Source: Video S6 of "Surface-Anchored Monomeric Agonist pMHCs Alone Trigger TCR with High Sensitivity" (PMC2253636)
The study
The authors place mouse CD4+ T cells from T cell receptor (TCR) transgenic mice on artificial antigen-presenting surfaces of known composition, such as glass-supported fluid lipid bilayers carrying chosen proteins, and test what the surface and the T cell must provide for the TCR to be triggered.

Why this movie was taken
It is part of the characterisation of a biotin-streptavidin bilayer designed to have controllable adhesion. The bilayer is POPC with 5 mol% DOPE-biotin, here without the adhesion ligand ICAM-1 (no (ICAM-1)2-streptavidin); a companion movie shows the bilayer with it. The caption does not say whether any other protein was anchored, or which transgenic T cell line was used. The bilayer was tilted at a very small angle, so gravity acts along the surface. The buffer contained 0.25 mM Ca2+ and 0.25 mM Mn2+ to activate the integrin LFA-1. Single panel, DIC bright field, no fluorescent marker; grey relief shows cell outlines. Frames 5 s apart, 200 frames, played at 50 times real time. No printed clock or scale bar; scale not given.

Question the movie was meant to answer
How do T cells behave on a slightly tilted bilayer without ICAM-1, and do they stay in place or change position over time?

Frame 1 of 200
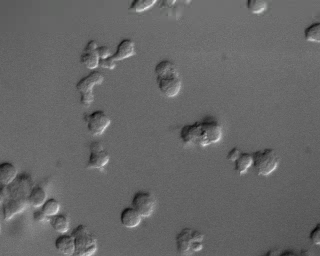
CD4+ T cells have settled onto a fluid lipid bilayer that lacks the ligand their main adhesion receptor needs. T cells normally grip an antigen-presenting cell through the integrin LFA-1, which binds ICAM-1 and links it through talin to cortical actin. Mn2+ is known to push LFA-1 toward its high-affinity form, so these cells should be primed to adhere. A phosphatidylcholine bilayer, however, offers little for cells to hold, and its lipids flow laterally. The slight tilt makes this a test of grip, since a cell with no anchorage should drift downslope under its own weight, whereas a bound cell should stay or crawl under its own power.

At the start, most cells sit in pairs, chains or clumps rather than singly. They may be holding one another through LFA-1 and ICAM-1 on neighbouring T cells, which Mn2+ would favour, though settling together is also possible. Many are rounded, as expected of cells that are not spreading, but several in the upper group are elongated or constricted, with narrow extensions, so their actin cortex is probably active. Such shapes do not require adhesion, because T cells can polarise in suspension. No cell shows an obvious broad, flattened lamella, but a single frame cannot reveal whether any is anchored or sliding.

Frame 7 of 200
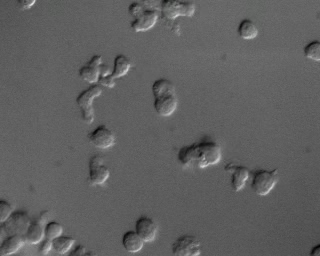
The T cells are sliding downslope together, so without ICAM-1 this bilayer gives their Mn2+-primed LFA-1 too little to hold. In about 30 s, many cells travel roughly one cell diameter in nearly the same direction. Rounded cells and clustered ones move alike, which fits gravity better than independent crawling. Neighbours travel different distances, so stage drift cannot explain all of it.

The rounded doublet is among the fastest, while the irregular, elongated cells in the left-hand file cover little more than half its distance. A lumpy cell near the doublet lags most, perhaps because it is damaged and weakly stuck. Such differences probably reflect variable friction or weak nonspecific contact.

The doublet stays joined as it slides, so these cells hold each other better than the bilayer does. Several cells still reshape, one on the right extending a pointed projection, so their cortex is probably active without enough traction to stop the slide.

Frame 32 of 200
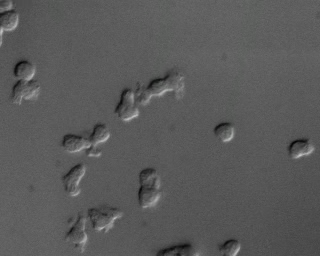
The T cells keep sliding downslope, and none we can follow stops or turns back, so Mn2+-primed LFA-1 still builds no lasting hold on this surface. In about two minutes the smooth, solitary round cell slides roughly five diameters, while the irregular cells at left cover about three to four. The lumpy cell I called weakly stuck has also slid out of view: it was slowed, not anchored.

Most tracked cells speed up, the solitary cell nearly doubling its pace. Inertia is negligible at this scale, so a shared change in tilt or a slow buffer flow may be adding to gravity; weakening contact is also possible.

Their cortex stays active. Two cells in the left-hand file become ragged with projections, their ragged neighbours above become smoother, and the central doublet extends and withdraws a small side projection. Such probing probably reflects actin remodelling that finds no firm anchor. The doublet stays joined, and the upper chain stretches without visibly separating, so cell-cell contacts still outlast those with the bilayer.

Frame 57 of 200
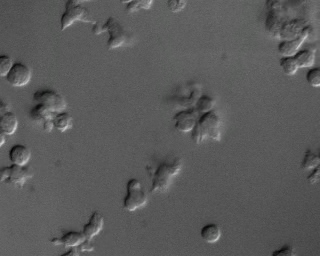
The T cells keep sliding at a steady pace, and none we can follow stops or turns back, so the bilayer still gives LFA-1 no lasting hold. The solitary round cell covers another five diameters in about two minutes, so the earlier speed-up has levelled off.

Large clumps arriving from upslope add a clue: the central one descends more than half again as fast as the solitary cell. Weight grows faster with size than drag does, so clusters should slide faster if nothing anchors them. A slow buffer flow could also push tall clumps harder, and some of their cells lie out of focus, probably stacked above the bilayer and held by neighbours.

Unequal speeds rearrange the cell contacts. The lower-left trio catches the elongated cell below it, while the upper chain's bridge thins until a gap appears. One trio cell sharpens into a spindle, then rounds while keeping a thin process, so its cortex probably remodels without gaining traction.

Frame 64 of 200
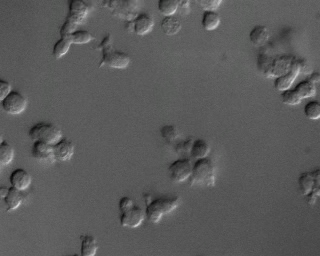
The T cells keep sliding downslope in the same direction, so Mn2+-primed LFA-1 still finds no lasting hold over these 35 s. The solitary round cell leaves the field, while other rounded cells arrive from upslope.

Size alone does not set speed, which qualifies my last note: the large clump at upper right descends only about as fast as the single round cell beside it, though the central clump again goes about half as fast again. The lower central doublet covers little more than half the distance of its ragged neighbour, which comes down alongside it. Weak, uneven friction probably adds to differences in weight and drag.

In the central clump, a blurred trailing cell comes into focus and falls behind its partners, perhaps because it is settling closer to the bilayer. Several cells reshape: the ragged cell below the left-hand round one smooths to a tapered form, and a wedge-shaped cell newly arrived at the upper left draws in its broad flat edge, compacting into an elongated body with one thin process. Their cortex is probably active, but none converts this into a stop.

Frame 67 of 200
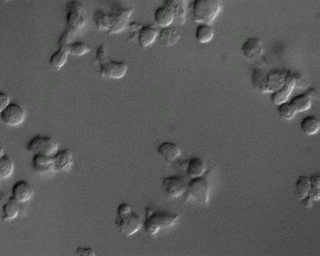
The T cells keep sliding downslope without stopping, so LFA-1 still has no lasting hold. The central clump descends roughly a cell diameter in 15 s, more than twice as far as the lower doublet, and is closing on it and its ragged neighbour. Unequal sliding can therefore bring cells together without active crawling, which may help build clusters. At right, the single round cell and the large clump beside it again travel nearly equally, as expected if weight alone does not set speed.

The clump's trailing cell is now in sharp focus as an oval, probably having settled or turned. It keeps pace with its partners, which weakens my suggestion that approaching the bilayer slowed it; the earlier lag may have been slack in the cell-cell contacts.

Two of its partners change outline, one growing ragged on its upslope side, the other more angular with a pointed edge. Cortical remodelling probably contributes, though tugging or rotation within the clump could too.

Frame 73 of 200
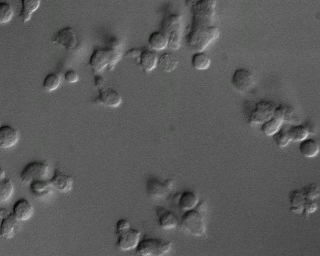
The T cells keep sliding downslope without stopping, and several now round up, as expected where no adhesive substrate holds them spread. In the upper-left file, two tapered cells joined at their tips become rounder within about 15 s and draw apart, leaving a narrow gap. The elongated cell beside them also becomes rounder, though it keeps a side process. Cortical tension probably drives this rounding. The link from the lower cell to the one above blurs but stays traceable as an out-of-focus streak, so it has probably lifted off the bilayer rather than broken. Only the contact between the two tapered cells visibly yields.

Unequal speeds also create contacts: at right, the large clump closes on the slower single cell ahead of it until its leading cells reach it, while the round cell behind keeps pace with the clump. The central clump again slides about twice as far as the lower doublet.

The central clump's trailing cell blurs again and looks two-lobed, so it had not settled for good; it is probably rolling or being lifted by its partners.

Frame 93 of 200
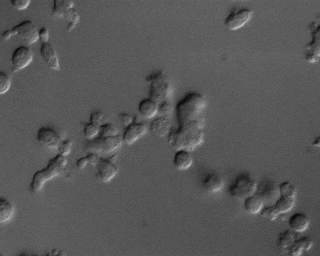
The T cells keep sliding downslope without a lasting stop, but two in the upper-left file change shape strongly, so they remain active without a grip. Within about 35 s the lower round cell draws out into a downslope taper while the blurred link above it comes back into focus, so together with the small cell beside it they form a constricted, worm-like body. The contact upslope had therefore probably persisted, raised off the bilayer, and the rounding was transient. The neighbour with the side process becomes star-shaped within 15 s, then compacts, leaving a string of small lobes or fragments at its side. Actin-driven protrusion and myosin contraction probably alternate here, with nothing anchoring the extensions.

Friction still varies. In 100 s the round cell ahead of the tall clump slides between five and six diameters, keeping pace with that clump, while the ragged four-cell cluster at lower right covers only about two. A single round cell almost catches this cluster from behind, so faster cells pile up against slower ones. Weak nonspecific sticking of the ragged cells could explain their slowness.

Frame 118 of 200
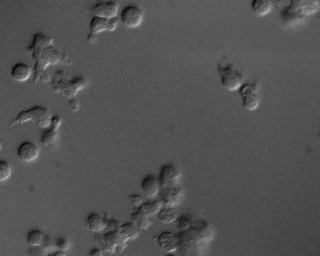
The T cells keep sliding without regaining a lasting hold, while cell-cell contacts now gather them into one large aggregate. The tall clump at right shortens from a tower into a compact, blurred mass against the clump now in the centre. A granular-looking cell comes into focus between them, probably dropping from the stack as it topples.

This central clump is a different one from the fast clump that has left the field, and it has no speed advantage. In about two minutes it slides roughly four diameters, somewhat less than a lone round cell at left. Linkage to slower partners probably holds it back, so clustering does not always speed descent. Raggedness is not the only source of drag either: over the last 90 s the smooth round cell beside the upper-left ragged group covers only about two-thirds as much as the one below it. Nearly all of that lag comes in the last 40 s, perhaps from a brief tether to those neighbours. The field's typical pace also eases late in this interval.

At upper right, an elongated cell becomes two-lobed and a second cell catches it. This follower grows spiky projections on its upslope side, which could be active protrusions or membrane dragged out by weak contacts.

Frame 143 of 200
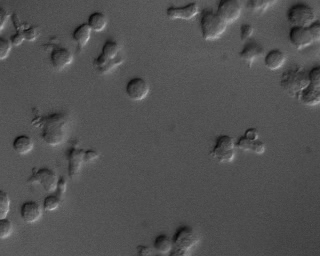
The T cells keep sliding downslope without a lasting stop, and several draw in extended shapes, probably by actomyosin contraction with no adhesion to hold them spread. The ragged cell at upper left first broadens into a triangular sheet, the nearest thing to spreading so far, yet it keeps descending. Within about a minute it compacts into a blurred, rounded body with ragged remnants upslope. Another worm-like cell below it likewise loses its long process. Protrusion alone therefore does not create a grip.

Friction remains uneven: the smooth round cell near the top leaves its ragged neighbours, which slide little more than half as far and for about a minute almost hang back before moving on. The round cell I thought was tethered now outpaces the one below it, so any restraint was temporary.

At right, the spiky follower draws level with its slower partner and loses its long upslope projections. Most of the large aggregate leaves the field. Cells across the field share a slower pace, reaching about half the earlier peak by the end, and their common path now leans slightly the other way from straight downslope. Gravity on a fixed tilt would not do this, so a slow buffer flow or a shift in tilt probably contributes.

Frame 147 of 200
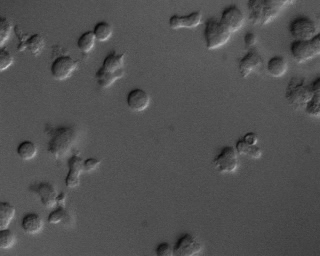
The T cells are still sliding downslope with no lasting grip. Shape changes in several of them suggest their cortex stays active. The solitary round cell near the centre descends about half a diameter in 20 s. A similar cell earlier averaged over 0.8, which fits the slowing I noted, though uneven friction could contribute.

The star-shaped cell at upper right pulls in its pointed downslope process and compacts, probably by actomyosin contraction without firm anchorage. In the left-hand cluster, one cell instead sharpens a corner into a small point, so protrusion and retraction occur at the same time in different cells.

Contacts rearrange too. The lumpy cell right of centre slides more than twice as far as the ring-like cell in the small group beside it, and the group swings until that cell sits more directly upslope. Unequal drag acting across a flexible cell-cell contact could explain this turn. At left, the rounded ragged body blurs further while the round cell beside it stays sharp, so it is probably tipping or lifting rather than spreading.

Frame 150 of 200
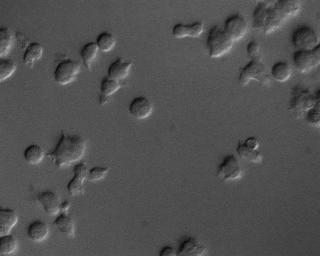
The T cells keep sliding with no grip, but several now push processes out ahead of themselves. In 15 s the solitary round cell near the centre slides about a third of a diameter, the same slow pace as before. In the joined pair at upper left, the lower cell tapers into a downslope point; the cluster below it lengthens and exposes a small leading lobe. Weak sticking should drag membrane out upslope, so these forward processes are more probably actin-driven, although some were faintly visible out of focus beforehand.

The star-shaped cell at upper right arches out again, with one arm reaching toward the round cell beside it, so the compaction I described was temporary.

At left, the blurred ragged body comes into focus as an angular cell with one spike upslope and another pointing at its round neighbour. It has probably tipped back toward the bilayer, which supports my reading of tipping or lifting; its spikes still do not hold it.

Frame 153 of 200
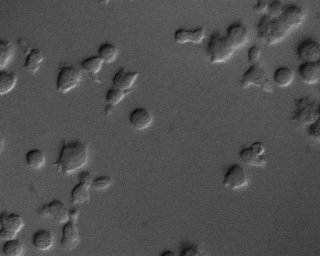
The T cells keep sliding without a grip, and the forward processes seen last time also fail to become footholds. In the joined pair at upper left, the lower cell gathers its tapered body and turns across the slope over 15 s, leaving its downslope process as a thin strand with a bent tip. Actomyosin contraction probably draws the cell body together, while its contact with the round partner helps turn it. The strand travels with the pair, so any attachment at its tip is too weak to stop them.

At left, the angular cell keeps its side spikes but slides away from its slower round neighbour, opening a clear gap; their closeness was not a lasting bond. The star-shaped cell at upper right broadens into a triangular sheet, again without stopping.

The solitary round cell covers about half a diameter, faster than before, while the left-hand round cell covers only about a quarter. Cells across the field nevertheless still share a pace not much over half of the earlier peak. Two effects therefore seem to combine: a common drive that has eased, and friction that differs from cell to cell and moment to moment.

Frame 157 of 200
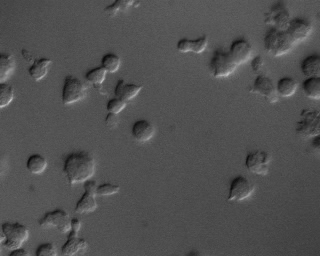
The T cells keep sliding without a grip, while several draw in their spread shapes, so protrusion still builds no lasting contact. Over 20 s, the angular cell at left loses its side spikes and becomes a blurred, rounder body with a blunt downslope point. Actomyosin contraction probably contributes, though renewed tipping could hide some spikes by taking them out of focus. The star-shaped cell at upper right likewise shrinks from a triangular sheet to a compact body, its arch filling in as it moves closer to its round neighbour.

Other cells do the opposite: the lower-right cell sharpens a downslope corner into a point, and a slim cell in the left-hand chain lengthens away from its partner. Each cortex therefore seems to remodel on its own schedule.

The solitary round cell again slides about half a diameter, the left-hand round cell just over a quarter. That persistent gap between two smooth, unattached cells favours cell-specific friction on top of the shared drive.

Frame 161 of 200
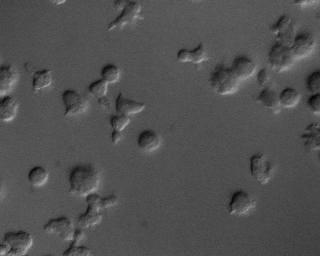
The T cells keep sliding without a grip. Over 20 s the left-hand round cell covers just over half a diameter, slightly more than the solitary round cell. The gap I called persistent has closed, so it did not reflect fixed cell-specific friction; weak contacts with the bilayer that form and break are more likely. The two-cell clump at upper right again outpaces both the round cell ahead of it and the solitary cell.

Cells continue to remodel in opposite directions. The slim cell in the lower-left chain shortens and blurs, while its triangular partner becomes ragged. The lower-right cell loses much of its downslope point and roughens its edge. Beside it, the lobed, ring-like cell lengthens along the slope and slides only about half as far, opening the space between them. Actomyosin contraction and actin protrusion probably drive these changes, though turning could contribute. In the central file, the tapered cell broadens into a sharp-cornered triangle, yet keeps descending.

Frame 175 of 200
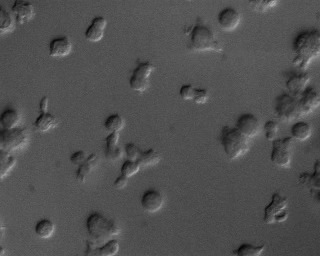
The T cells keep sliding without regaining a grip, even as several extend broadly. Near the top, a tall cell newly in view carries a flat, pointed leading edge and a frayed side, yet it descends about as fast as the solitary round cell. Actin probably drives this spreading, which still makes no foothold.

At right, the star-shaped cell leaves its round neighbour: it flattens and blurs, then gathers into a blocky body well downslope, while the neighbour slides little more than half as far as the solitary cell. That smooth cell's lag again points to brief, weak sticking. The two-cell clump now only matches the solitary cell, so its earlier lead was temporary.

Other shapes reverse too. The ragged cell at top draws in its long spike, while one at left extends a thin process upslope, which then shortens into a rod. The left-hand cell that lost its spikes stays a single large rounded body as it slides toward the edge of the field. Upslope of it, a pointed cell beside the branched central cluster blurs and resolves into a small round body and a ragged one. It was probably two overlapping cells, or one that shed a piece.

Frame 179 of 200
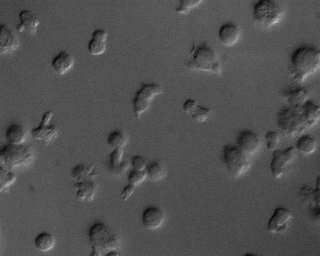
The T cells keep sliding without a grip, and the spread ones are no slower than the rounded ones. The tall cell near the top keeps its broad, pointed leading edge for all 20 s, yet descends slightly farther than the smooth round cell low in the centre, so its protrusion probably lacks the integrin anchorage needed to bear load.

That round cell covers about 0.8 of a diameter, near the earlier average, and the lower-left one about 0.7. Cells across the field have regained most of the pace they lost, although the small cells at right still lag. Such a common recovery in unconnected cells supports a shared change in flow or tilt.

Cortical remodelling continues. The ragged cell left of the tall one bends into a crescent with a downslope point, while the outer cell of the branched central cluster rounds up within about 10 s, probably by contraction. In the doublet between the tall cell and that cluster, the ragged partner slides ahead and swings the pair round without separating, so their contact outlasts any hold on the bilayer.

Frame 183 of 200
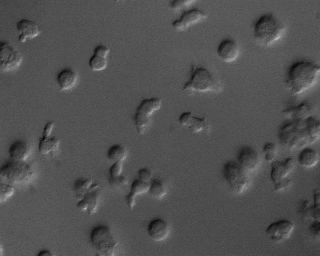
The T cells keep sliding without a grip, and the spread cell is now among the fastest, so its protrusion does not act as an anchor. Over 20 s the tall cell near the top descends well over half as far again as the solitary round cell. Its broad edge also remodels: the small lobe at one corner fades while the opposite corner sharpens, making the cell triangular. Actin turnover probably moves the protrusion, though tipping could contribute.

Across the upper field, a smooth round cell, a doublet and the crescent cell all slide similar distances. That suggests a shared drive, while the solitary cell, which slows to about half a diameter, probably meets extra local friction.

Other cells change shape as they go. The ragged cell at upper left draws itself compact, and an arm of the branched cluster thins to a tail. The small cell at right pinches into two lobes, perhaps by cortical contraction. The lower-right cell swings broadside to the slope, consistent with a pivot on uneven, yielding contact.

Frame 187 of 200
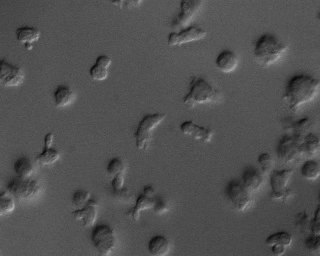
The T cells still mostly slide, but one shows the nearest thing to a stop so far. The large, oval cell at lower left, the one that was angular and spiked some minutes ago, scarcely advances in 20 s, while the solitary round cell beside it slides on and the ragged cluster above comes down against it. Its outline sharpens, so brief nonspecific sticking is plausible, though a stacked pair tipping or overlapping could mask its travel. Lasting LFA-1 adhesion need not be involved.

The tall, spread cell loses the lead I stressed, moving only as far as the smooth round cell upslope, about half a diameter. The solitary round cell recovers to about three-quarters. Speeds reverse too readily for shape to set them, which favours transient, uneven friction.

Cortical activity continues in both directions. The crescent cell draws its upslope arm into a sharp point, the left-hand round cell becomes angular, and the lower-right cell pushes out a rounded downslope lobe, perhaps a bleb. The small cell at right largely rounds up, so its pinching was not a lasting division into lobes.

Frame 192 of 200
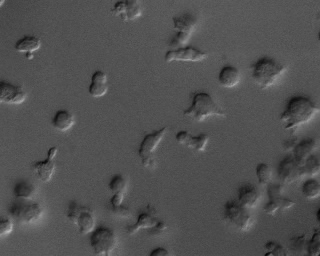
Most T cells still slide, but the oval cell that nearly stopped now holds for about 45 s in all, advancing under a fifth of a diameter in these last 25 s. That strengthens my reading of brief sticking and weakens tipping as the sole explanation. The ragged cluster upslope slides down and piles against it, so even one slow cell can seed a clump. Without ICAM-1 the bond is probably nonspecific, though the movie cannot identify it.

The left-hand round cell meanwhile loses its angular outline and covers more than a full diameter, while the upper-right round cell covers about 0.7. Uneven friction fits this better than a uniform change in flow or tilt.

The tall cell flattens its downslope edge and draws both ends into fine points, yet keeps pace with that upper-right cell. Actin probably supports this shape, still without load-bearing contact. The upper-left doublet swings into line with the slope but stays joined, so its cell-cell bond again outlasts any hold on the bilayer.

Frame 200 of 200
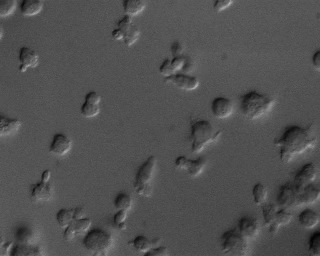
The T cells end the movie still mostly sliding, but the local sticking persists. The stalled oval cell at lower left gains almost no ground downslope in these last 40 s, nearly a minute and a half in all, while the upper-right round cell covers nearly one and a half diameters. The small cells piled behind it are held back too and resolve into a cluster of rounded lobes. One weakly stuck cell can therefore block others without each needing its own bond to the bilayer.

The blurred group at far left descends fastest, by roughly two typical cell diameters. These cells probably ride higher, with less contact or more exposure to flow.

The tall cell draws its broad downslope base into two short processes, probably by actomyosin contraction, without slowing. The left-hand round cell turns angular again.

Over about 17 minutes, active shape change and Mn2+ thus fail to keep most cells in place here. In the companion movie, on ICAM-1, most cells barely shift over 40 s, so the missing ligand is the likely cause of the sliding.

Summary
CD4+ T cells need both active LFA-1 and an immobilised or load-bearing ligand to grip a surface. Here Mn2+ should activate LFA-1, but the bilayer lacks ICAM-1. By 30 s many cells had slid about one diameter in a shared direction, and sliding continued to the end at about 16.6 min, replacing the field's population with cells from upslope. The typical pace was not constant: it rose to about 1.2 diameters per 25 s near 6 min, fell to about half that by 11–12 min, then largely recovered, while the common path turned by about 25°. The direction fits gravity, but these shared changes suggest that slow buffer flow or shifting tilt adds to it.

Cells also changed shape throughout, probably through actin protrusion and actomyosin contraction. Extensions formed and withdrew (about 6–12 min), and a broadly spread cell kept sliding from about 14.5 min. Contacts between cells often outlasted contacts with the bilayer: unequal speeds gathered cells into a large aggregate by about 10 min, though some contacts broke. On top of the shared pace, individual speeds varied and reversed rank, suggesting weak, intermittent friction. Brief slow spells occurred near 9–11 min, but the only sustained near-stall began at about 15 min, holding back small cells behind it.

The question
Without ICAM-1, most T cells do not stay in place: they slide in a common direction, rounded and elongated cells alike, and those we followed did not turn back. Frames 1–32 show this early and frames 175–200 late; between those last two, a smooth round cell and the spread cell beside it descend similar distances, about four round-cell diameters. Frames 183–200 show the exception, one cell that nearly stalls for over a minute. The companion movie with ICAM-1 gives the contrast: over 40 s about three-quarters of cells or clumps there shift less than a quarter of a diameter and none slides most of a diameter, whereas here the typical slide is about 1.4 diameters. Other work also finds that Mn2+ increases T cell attachment to ICAM-1 bilayers (PMC5376635). The movie answers the behavioural question clearly, and with its companion it supports missing ICAM-1 as the cause. This is one movie per condition, the slope direction is inferred, and flow is not excluded.

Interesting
1. Cells change shape without gripping. The spread cell slides as fast as a round neighbour (frames 175–200), so protrusion may not need integrin anchorage. I am confident of the uncoupling, less so that actin drives every shape, since tipping and injury also alter outlines. LifeAct imaging, latrunculin or blebbistatin, and a viability dye would test this.

2. Cell-cell contacts outlast bilayer contacts. Mn2+-activated LFA-1 may bind ICAM-1 on neighbouring T cells; activated CD8+ T cells are known to cluster this way (PMC6143661). I am confident that many contacts persist, but their molecular basis here is a guess. LFA-1 blocking antibody, ICAM-1-deficient cells, or omitting Mn2+ should reduce clustering if this is right.

3. A shared drive and local friction both set speed. The whole field slows and recovers together (frames 75–175), yet two similar round cells at left swap speed rank (frames 110–143), and one large cell nearly stalls late. Bilayer defects or nonspecific bonds could act as brief brakes. I am confident that both vary, unsure why. Interference reflection imaging with a labelled bilayer, plus tracer beads to measure flow, would separate these explanations.

